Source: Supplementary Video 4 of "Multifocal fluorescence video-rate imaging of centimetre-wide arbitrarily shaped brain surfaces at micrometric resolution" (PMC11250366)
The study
The authors build a wide-field fluorescence microscope (MFIAS) in which a spinning disc of glass plates shifts the focus while patterned light illuminates only the in-focus regions, so that a curved surface is recorded in one exposure. They use it on the cortex of live mice.

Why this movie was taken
To test the method on immune cells. A C57BL/6J mouse had its dorsal skull replaced by a curved glass window (craniotomy). Neutrophils were labelled by intravenous Alexa Fluor 488 anti-Ly-6G antibody, shown in greyscale (label bright); the paper says blood vessels are also visible. Left: global view, scale bar 1 mm. Right: enlargements of the boxes of matching colour; scale bars 100 µm (yellow, purple, green, blue), 200 µm (red, shown alone in a later part). A clock is printed (00:00 in the first frame, 09:17 in the last), but its units, and whether it restarts between parts, are not stated. Frame interval is not given.

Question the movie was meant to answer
Where are labelled cells seen across the brain surface, and how does each behave over time?

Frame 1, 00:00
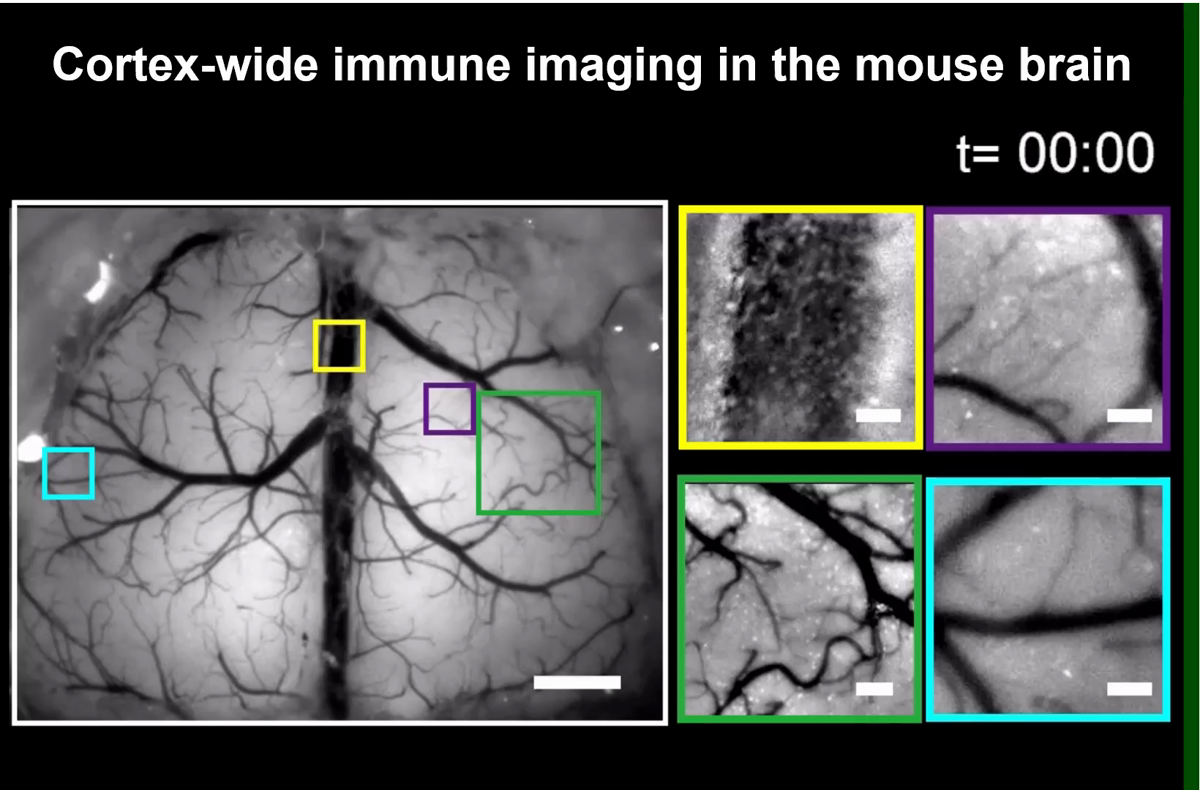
The dorsal cortex of a living mouse is a blood-drainage landscape. Surface veins collect blood from both hemispheres and empty into the superior sagittal sinus, the roughly 300 µm-wide channel along the midline, with the meninges lying over them. Neutrophils patrol this circulation: most are swept along, but in other vascular beds they slow, roll and adhere where endothelium displays selectins and integrin ligands, then may crawl or leave the vessel. The injected antibody binds Ly-6G on the neutrophil surface, so the experiment can ask which cells flow, stick or migrate, and whether this differs between regions.

At this moment, the larger vessels are dark against the brain, probably because haemoglobin absorbs light and the plasma carries little label, while the tissue glows diffusely. Labelled cells are already widespread: small bright points are scattered between the vessels of the lateral cortex, and a few cluster at a venous branch point there. Those between large vessels may sit in unresolved capillaries or in the meninges. Finer speckle covers the sinus, but blood cells, dural cells and tissue texture cannot be separated there. Surgery may have activated some neutrophils, but one frame cannot show whether any are arrested or moving.

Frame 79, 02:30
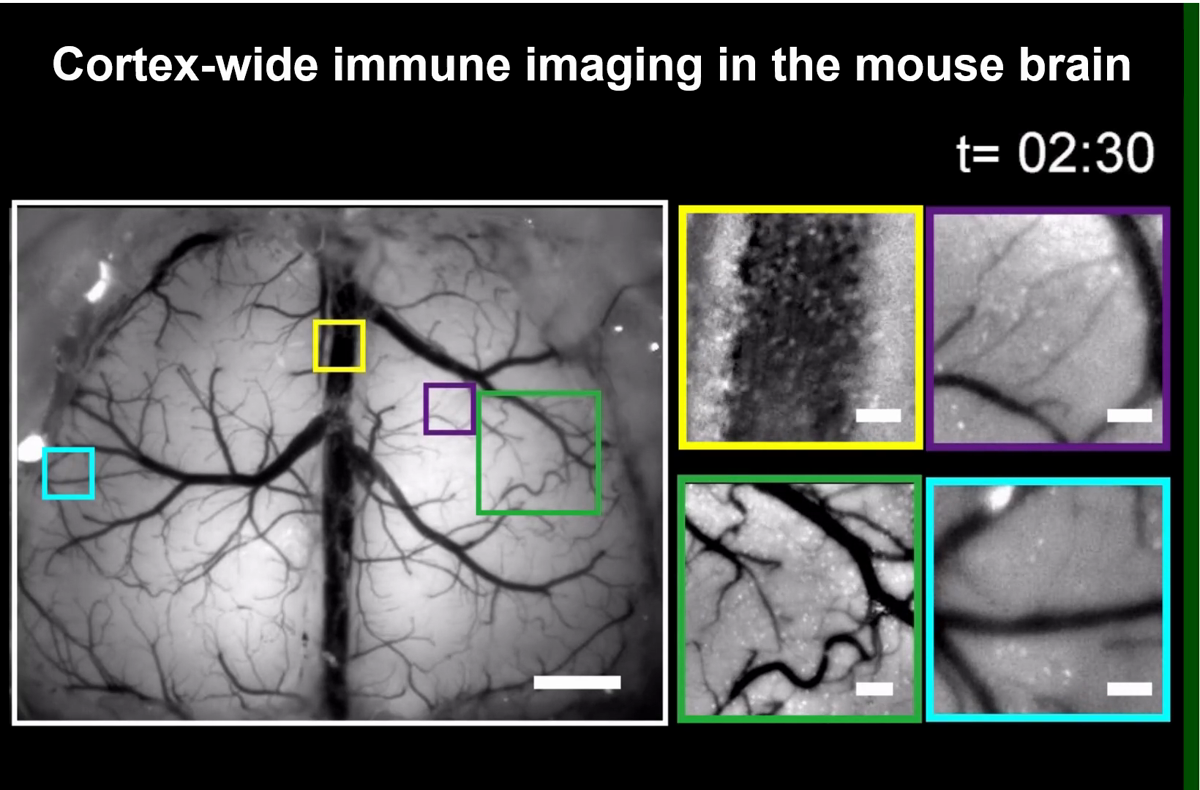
Labelled neutrophils crawl through the tissue between the veins, while a brighter Ly-6G-labelled mass builds on one lateral surface vein. Beside that vein a cell moves nearly 30 µm between 00:00 and 02:30, and a cell in the tissue medial to the opposite branch point moves about as far. A bright body nearby hardly moves, so tissue drift does not explain it. If the clock counts minutes and seconds, this is about 11–12 µm per minute, close to neutrophil crawling in inflamed muscle venules (PMC4007766). Whether these cells are inside small vessels or in the meninges cannot be seen.

The mass first shows at the vein's margin at 01:24, spreads over the lumen and measures about 70 by 45 µm by 02:30, blur included. That is too large for one neutrophil. Blood flowing past would not stay at one wall, so something is being held: probably several adherent cells, perhaps with platelets. Leaked label near the window edge could look similar.

The cluster at the opposite branch point spreads modestly. The sinus speckle changes gradually rather than completely between samples, which fits slow cells more than fast flow.

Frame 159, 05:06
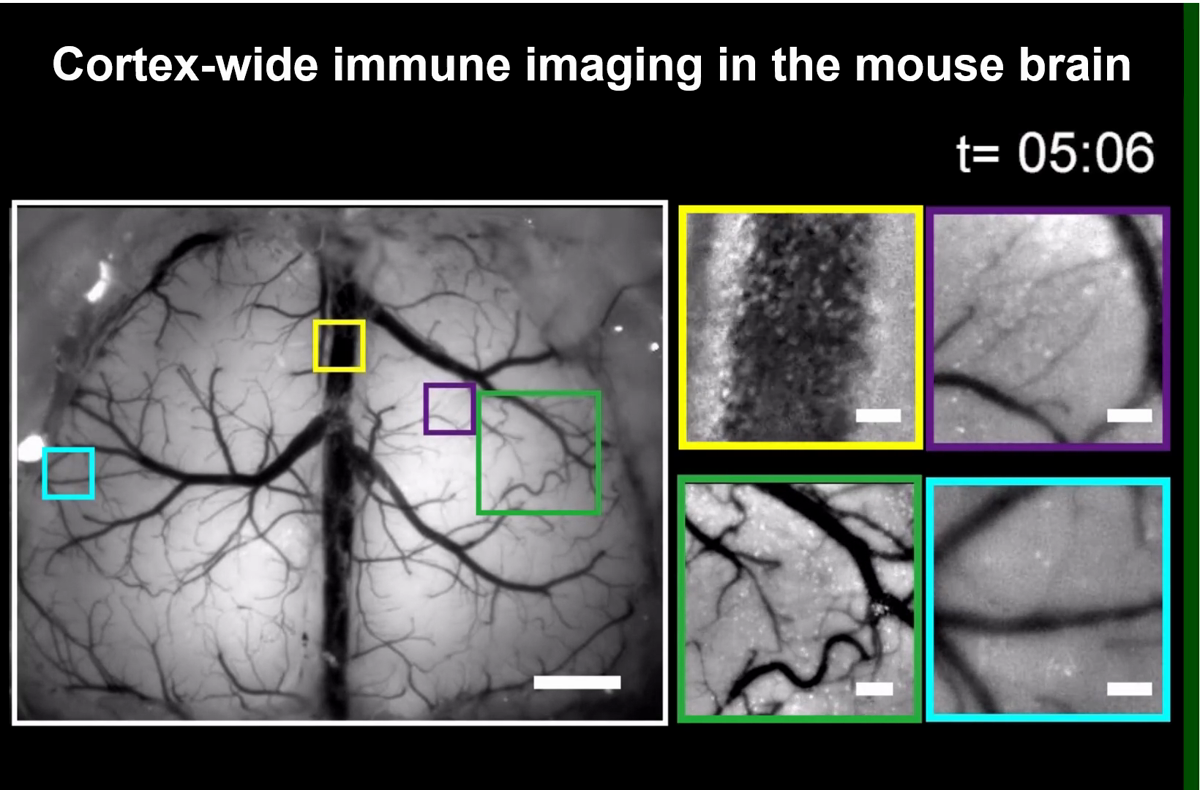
The mass held on the lateral surface vein lets go. Its Ly-6G signal falls by about half between 02:30 and 02:42, shrinks further through 03:06, and from 03:12 lies as two faint patches along the vein. The second patch sits about 70 µm farther toward the window edge, stays there until 03:36, and then disappears. The mass therefore broke up, and part of it probably slid along the vein and lodged again before being carried off; the direction of flow is not visible. Bleaching is unlikely because labelled cells nearby stay bright. No halo remains in the tissue, which weakens the leak idea and gives no sign that cells crossed the wall here.

Neutrophils beside this vein keep crawling through the whole episode without turning toward it. One cell that entered the tissue earlier follows a narrow line, and others wander, so the mass did not visibly recruit its neighbours.

The cluster at the opposite branch point spreads a little and rearranges slowly, so its cells are probably shifting within a fixed pocket and being joined by a few others. Over the sinus, labelled points keep changing position without net build-up.

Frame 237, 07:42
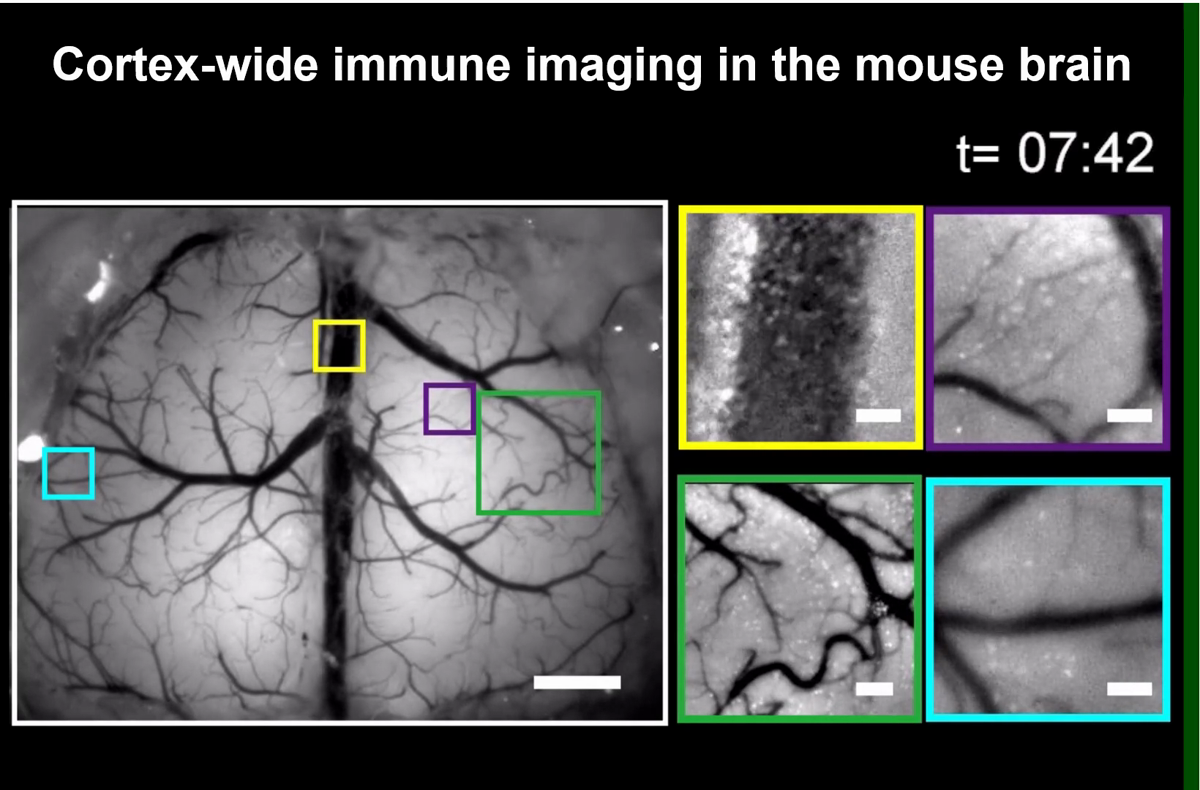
Ly-6G-labelled material is held again at nearly the same site on the lateral vein. It appears at 05:24, is brightest at 05:36, dims and brightens again near 06:00, and is gone by 06:24 without residue. At about 45 by 33 µm, blur included, it looks larger than the single labelled cells beside it, so a small clump is likelier than one neutrophil. Return to a site within about 10 µm of the first mass suggests that this stretch of wall favours weak capture, perhaps because surgery activated its endothelium, but two events cannot establish the cause.

Neutrophils between the veins keep crawling. Beside this vein three cells can be followed throughout, each shifting roughly 11–15 µm per minute. One passes across the line of a fine vessel without being deflected, which suggests that it lies in another layer, probably the meninges or a separate small vessel. In the tissue medial to the opposite branch point, a bright cell advances and then reverses near 07:00.

The branch-point cluster reaches its widest extent near 07:12. Some cells over the sinus can now be followed for a minute or more, so they are crawling or held there rather than streaming past. One sinus margin brightens, but its edge also shifts inward.

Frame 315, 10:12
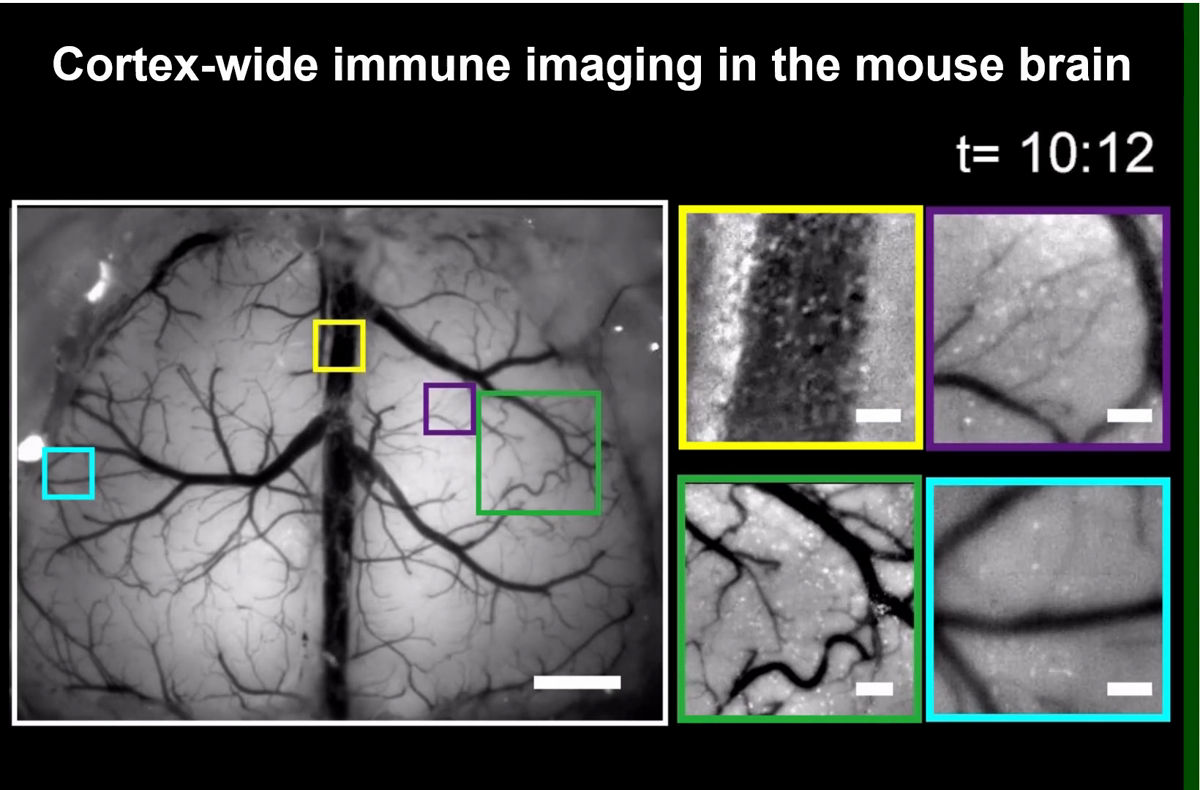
Neutrophils keep moving across the cortex while the lateral vein stays clear, so the two captures led to no lasting adhesion or plugging there. The bright cell in the tissue medial to the branch point travels back the way it came and then turns aside, covering about 50 µm in 2.5 clock minutes. It is therefore crawling, not arrested. Beside the lateral vein a cell comes down a narrow line toward the spot where another began, which suggests a shared guide such as a small vessel or tissue fibre. The number of labelled points stays level, so movement here means redistribution without recruitment.

A tortuous surface vessel below the branch point briefly loses much of its dark blood column at 08:30 and 08:36, mostly along one wall, and is dark again by 08:42. A stream poor in red cells or rich in label probably passed through; true narrowing is the main alternative.

The branch-point cluster keeps its place while its bright points rearrange. Over the sinus some points persist for a minute or more, so they are slow cells or fixed structures, and a dark spot stays at one margin from 08:36. The opposite margin brightens while its edge lies farther inward, so tissue shift may explain much of this.

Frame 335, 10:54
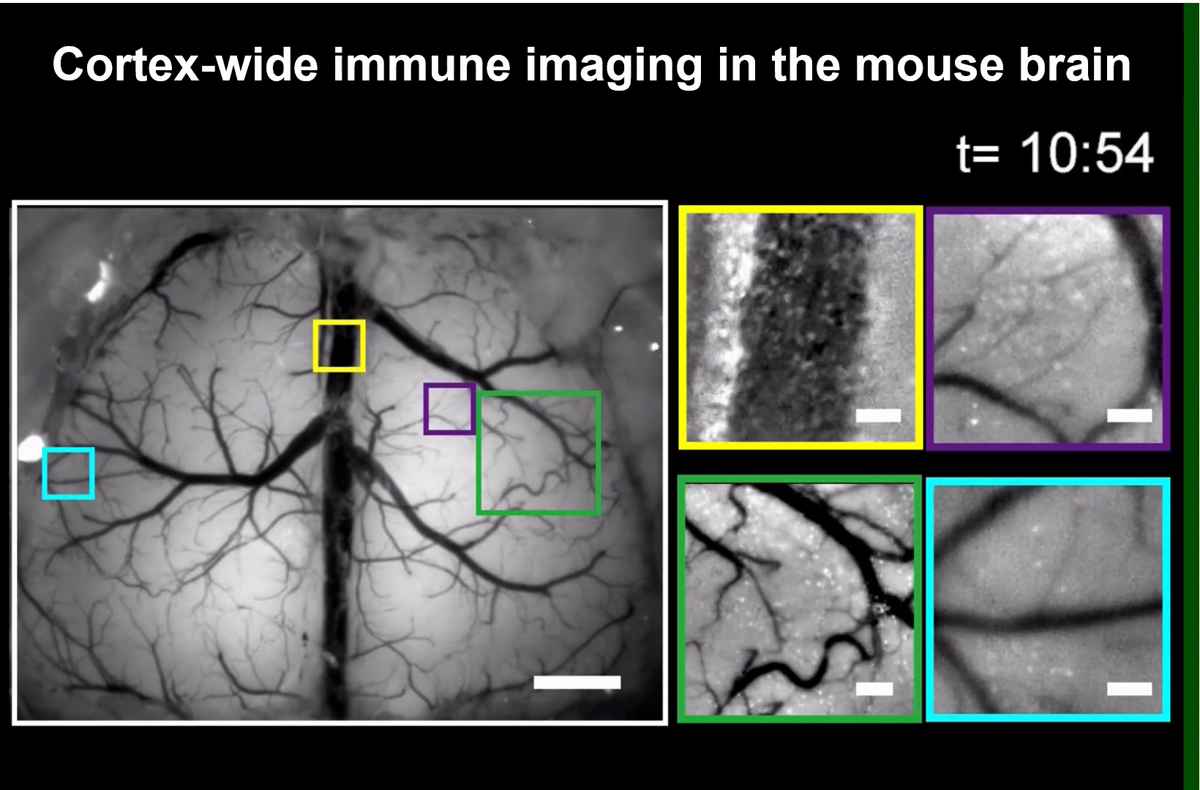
The cortical surface stays in the same state: neutrophils crawl, and no new capture appears on the lateral vein. The bright cell in the tissue medial to the branch point moves on by several micrometres, and the cells beside the lateral vein keep shifting. Their numbers remain level.

The cluster at the venous branch point holds its place. Its bright points rearrange between 10:12 and 10:54, but its extent stays within its usual fluctuation, so the cells appear to move within the pocket more than to leave it. A pocket that keeps its cells while the surrounding population crawls past may offer stronger adhesion or a physical trap, though the movie shows no cause.

Over the sinus, the dark spot persists and some bright points keep their positions beside it, while others shift gradually. The cells seen here are therefore slow or held in the sinus wall or overlying dura, and some points may be fixed texture; faster cells in the blood would not be resolved. The sinus margin that had brightened is dimmer by 10:48 and its edge lies farther outward, which argues against lasting accumulation there.

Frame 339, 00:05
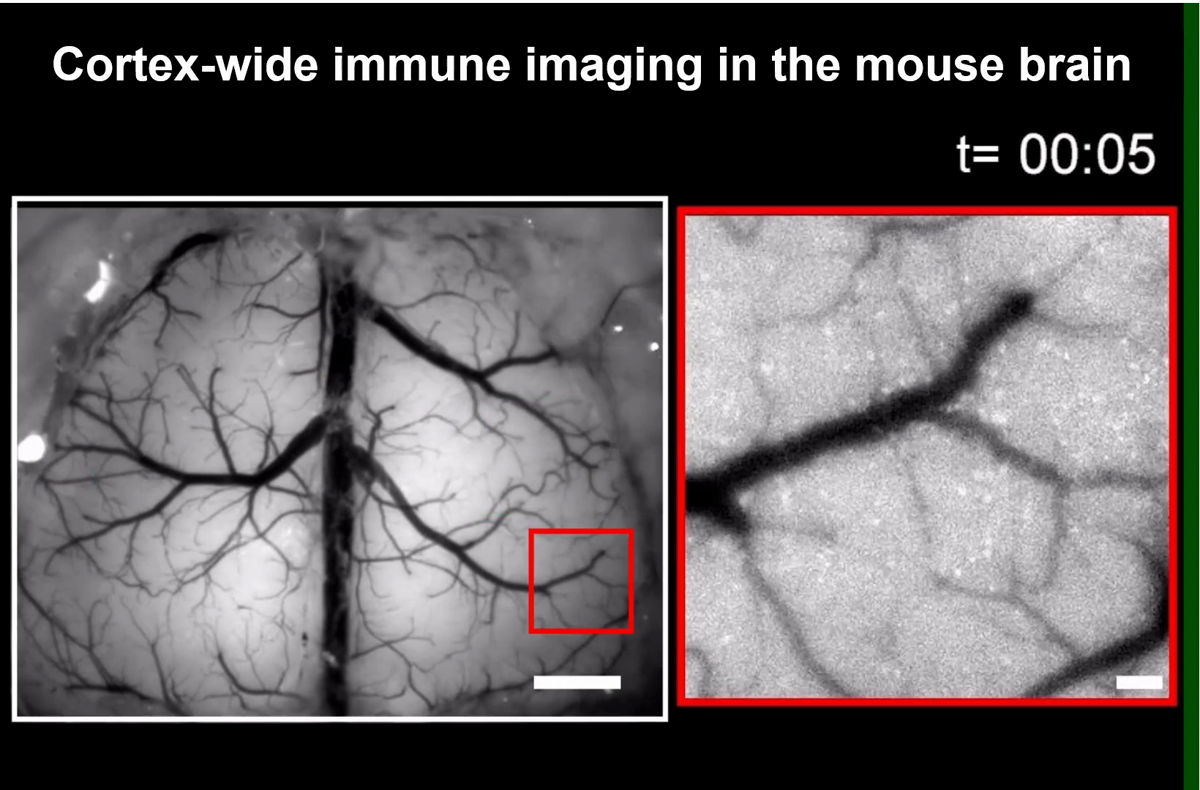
The observation returns to the first minutes of the same session and turns to another drainage territory, so the difference between these views is not a later response by the cells. The clock restarts at 00:05, and brightness changes across the cortex match the earlier part within about one second. Here a lateral tributary carries blood from the cortex toward the larger vein that drains to the sagittal sinus, joined by finer side branches. Its blunt lateral end is probably where it turns down into the cortex.

Ly-6G-labelled points lie scattered between the vessels. A compact bright patch, about 40 by 25 µm, sits in the tissue angle between the main vein and its side branch and is probably a few neighbouring cells. The lumens are dark and hold no obvious mass. These cells may be in capillaries, on vessel walls or in the overlying meninges, and one noisy sample cannot separate held from crawling cells. The global view puts this scale bar nearer 100 than 200 µm, making the vein roughly 70 µm wide at half depth.

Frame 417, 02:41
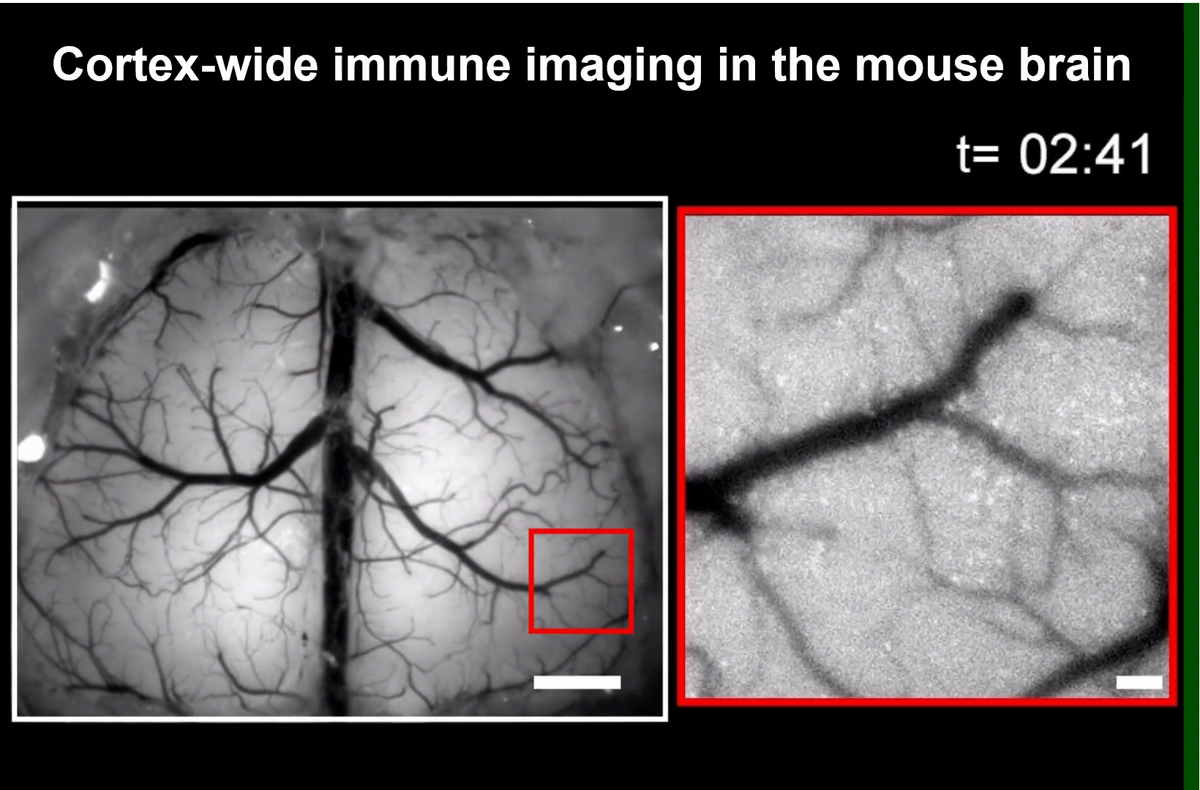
Neutrophils crawl through the tissue around this tributary, while its main lumen and side branches stay dark and hold no large mass. Near a fine vessel at one side a cell travels more than 50 µm between 00:05 and 02:41, and cells between the fine branches shift tens of micrometres on winding paths. The population keeps much the same size and general distribution, so the tissue looks stable although its cells are on the move. Many lie close to vein margins, and few overlap the lumen; this fits movement in perivascular tissue, the meninges or small vessel walls, which cannot be told apart.

In the angle between the main vein and its side branch, one compact patch stays in place from 00:05 until about 01:53 and has spread into separate points by 02:11. It was probably a small group of held neutrophils that moved apart.

A looping surface vessel at the edge of this territory turns from dark to slightly brighter than tissue near 02:05 and back. Label-rich or red-cell-poor blood may have passed, although focus could alter so small a change. There is no net recruitment, and no cell can be shown to leave a vessel.

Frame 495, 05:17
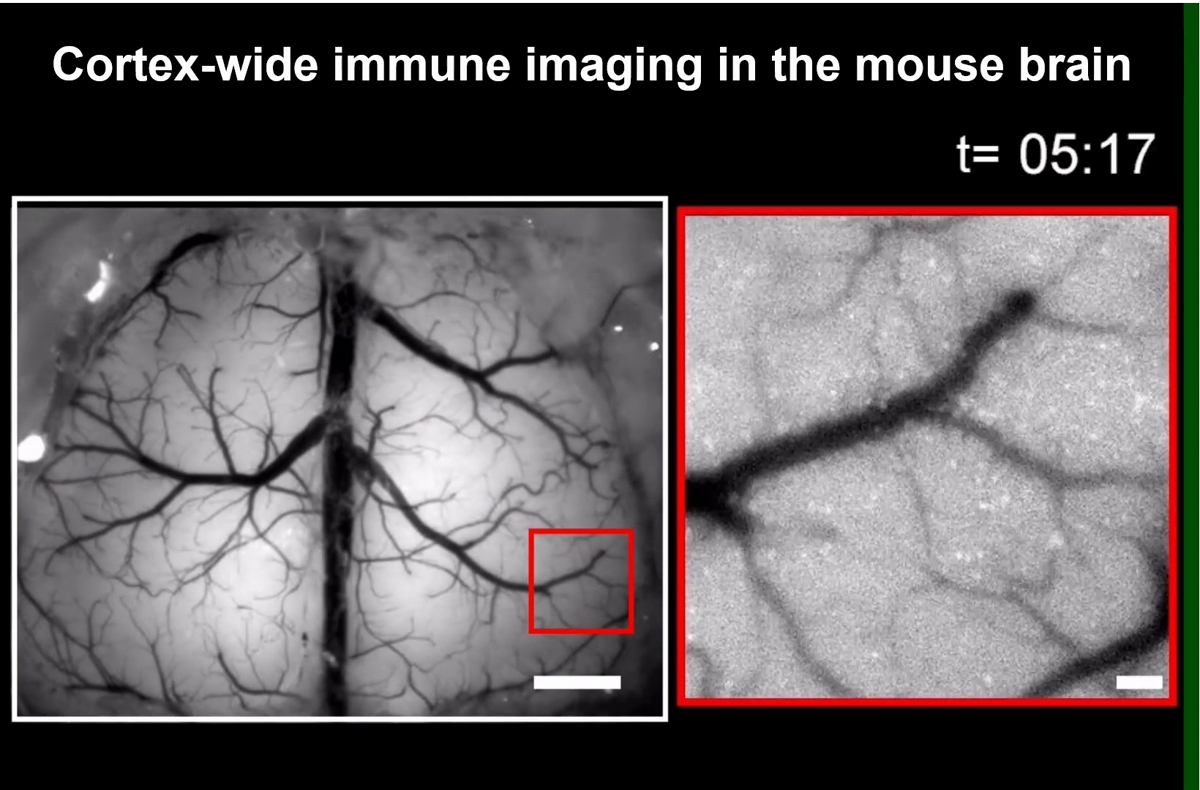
A fine branch of this tributary captures a labelled body near the end of the interval. Where the thin vessel runs down from the side branch, its dark lumen is interrupted by a bright body that is faint at 04:59, distinct at 05:05 and still there at 05:17. It is about 30–40 µm long, blur included, so probably several neutrophils or a clump with platelets lodged at a narrow point. The main vein and side branch keep dark lumens, so the capture is local.

At the edge of the territory a looping surface vessel fills with bright material twice, at 03:11–03:17 and 05:05–05:11, and is no longer bright one sample later. The brightness has the shape of the lumen and exceeds the tissue, so label-rich material probably passed through or briefly paused; a reflection cannot be excluded. It suggests that labelled boluses can travel in these small surface vessels.

Neutrophils in the tissue keep crawling on winding paths of roughly 10–20 µm per minute, including cells between the fine branches and along the main vein's margins. Their number stays level. The bright point at the main vein's margin may be one such cell pausing there. No common direction emerges, and no exit from a vessel is resolved.

